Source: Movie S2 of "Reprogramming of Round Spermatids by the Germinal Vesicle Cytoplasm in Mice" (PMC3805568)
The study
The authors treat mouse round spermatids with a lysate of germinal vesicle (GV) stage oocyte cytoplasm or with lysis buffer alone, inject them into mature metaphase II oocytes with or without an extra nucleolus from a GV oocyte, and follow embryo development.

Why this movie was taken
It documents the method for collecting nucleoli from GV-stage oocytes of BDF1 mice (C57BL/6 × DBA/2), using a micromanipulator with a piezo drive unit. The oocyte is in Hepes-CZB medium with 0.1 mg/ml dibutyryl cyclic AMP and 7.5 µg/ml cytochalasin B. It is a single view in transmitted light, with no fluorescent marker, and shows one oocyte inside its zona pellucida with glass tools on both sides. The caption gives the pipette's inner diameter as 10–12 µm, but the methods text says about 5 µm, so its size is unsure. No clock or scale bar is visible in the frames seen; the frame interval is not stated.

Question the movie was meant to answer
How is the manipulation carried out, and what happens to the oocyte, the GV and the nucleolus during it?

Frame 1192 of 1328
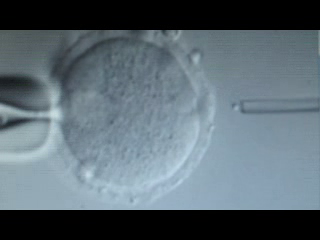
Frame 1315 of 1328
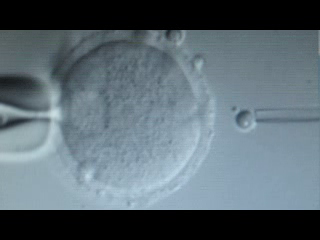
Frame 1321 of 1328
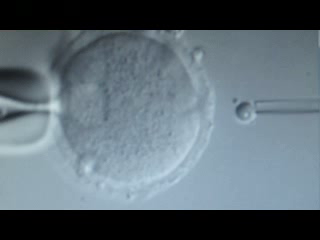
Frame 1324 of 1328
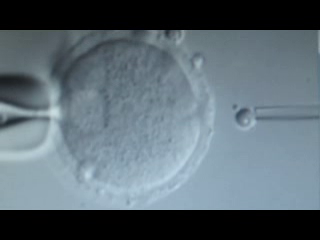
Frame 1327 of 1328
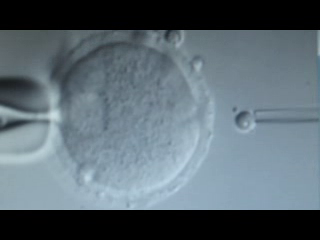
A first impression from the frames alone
Separate nucleolar bodies fuse into one smooth sphere of the original nucleolar width. Seen: a short body waits in the bore at 1213, a smaller ball with more material behind it sits at the mouth at 1251, and one smooth sphere remains by 1289. Its width matches the nucleolus in the intact GV within reading error. Known: somatic and frog oocyte nucleoli can behave like liquid droplets, but fully grown mouse oocyte nucleoli are usually described as compact, inert bodies. Inference: this body still has surface tension and can coalesce outside the nucleus, even in medium. Roughly conserved volume argues against much swelling, dissolution or loss. Fusion also argues against a closed membrane around each piece. It matters practically, because a transferred nucleolus may be a reassembled one with altered internal order.

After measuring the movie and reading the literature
Broken egg-cell nucleolus flows back into one ball
In one filmed mouse egg, the nucleolus drawn into a narrow glass pipette appears as three pieces and comes out as one ball of about the original size, as expected for a liquid-like body whose ability to fuse on contact was already known.

The nucleolus of a fully grown mouse oocyte is usually called compact, so it is striking to see it apparently broken and made whole. This is one nucleolus in one movie, with no molecular marker, membrane dye or frame rate.

The smooth nucleolus is squeezed into the pipette mouth between frames 712 and 748. The break is not seen, but when the bore comes into focus it holds three bodies with curved ends: a small lead bead, a long sausage and a short trailing piece. On expulsion they return in reverse order. The short piece emerges and rounds up alone, 11.3 px wide. The long piece closes the gap and meets it at 1240, giving a two-lobed shape; by 1243 there is one ball, which grows as the rest drains in. The last bead vanishes at the mouth by 1270-1276 while the ball enlarges. So one join of two is seen as fusion, and the second is inferred.

The ball ends at 19.8 px against 19.0 px for the intact nucleolus, a volume ratio of 1.13. Hiding part of the nucleolus, as the pipette does, barely changes the fit. Two measurements are less kind. Summing the pieces in the bore gives 0.9 to 1.4 times the original volume, depending on the assumed radius. The gaps between pieces stay nearly constant, as they would if an invisible thread joined them.

I still favour a liquid-like drop that broke and coalesced (82%). Rounding of the free piece and the two-lobed merger do not fit a stiff elastic body. Surface tension, lack of a membrane and internal order are not measured. A bright spot appears inside the ball after merging; trapped fluid is a guess. A 5.5-px bead touches the ball without visibly merging; its nature is unknown.

Movie S1 cannot test re-fusion: the nucleolus enters a relatively wider bore, is mainly one body afterwards, and is never expelled.

The source paper describes collection only; text and both figures do not mention breakage or fusion. The biology is known. PMC6101414 says isolated mouse oocyte nucleoli fuse efficiently on contact in vitro, citing Fulka et al. 2012, and reviews repeat it. Frog nucleoli in pipettes flow, neck and pinch off. PMC6101414 also reports rapid loss of bare nucleoli in plain medium, so persistence here may reflect PVP, a nucleoplasm coat or short duration.

What remains is practical: a collected nucleolus can be a reassembled one, in this single case.

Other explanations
Pieces still joined by a thin thread (stretched, never fully divided): gaps stay at 14-16 px edge to edge in the bore, which this would also give; no thread is visible, and the first piece rounds alone. Below-resolution threads are not excluded. A liquid thread would still be liquid behaviour; a stiff elastic body does not fit. 8%.

Some bodies are nucleoplasm or cytoplasm plugs, or the ball carries a nucleoplasm coat: final volume 1.13 times intact allows some; no granules are seen in the bodies; no marker. 7%.

Membrane-bound vesicles fusing: no dye, so not tested; merging within a few frames and the final volume make it unlikely. 2%.

Focus or fit artefact: masked and mis-started fits change D by under 0.5 px, against growth of about 8 px. Under 1%.

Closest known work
PMC6101414 (opened), nearest: states that isolated mouse oocyte nucleoli are non-membrane-bound, liquid-like and 'fused efficiently when NPBs were contacted in vitro', citing Fulka et al. 2012 (giant mouse oocyte nucleoli). Same: mouse GV nucleolus fusing outside the cell. Differs: isolated nucleoli, not pieces of one made by the pipette; also reports rapid loss in plain medium.

PMC11065130 (opened) and PMC8066131 (opened): reviews repeating the fusion and its use in micromanipulation.

PMC12146704 (opened): frog nucleoli in pipettes flow, neck and pinch off, and relax after ejection. Same mechanics, another species, properly measured.

Fulka et al. 2012 itself was not found and not read. Left as new: only that one nucleolus was split and re-formed during routine collection.

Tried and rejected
Thresholded aspect ratio: mask merged with pipette and bead. Relaxation time or viscosity/tension ratio: no frame rate, kept frames every third, pipette pushing. Microns: pipette size contradictory (5 versus 10-12 um). Proof of volume conservation from bore lengths: depends too strongly on assumed radius. Independent motion of the pieces in the bore as evidence of separation: gaps are nearly constant, so dropped. Small bead as a non-fusing control: identity and true contact unknown. S1 as a repeat of fusion: not a test.

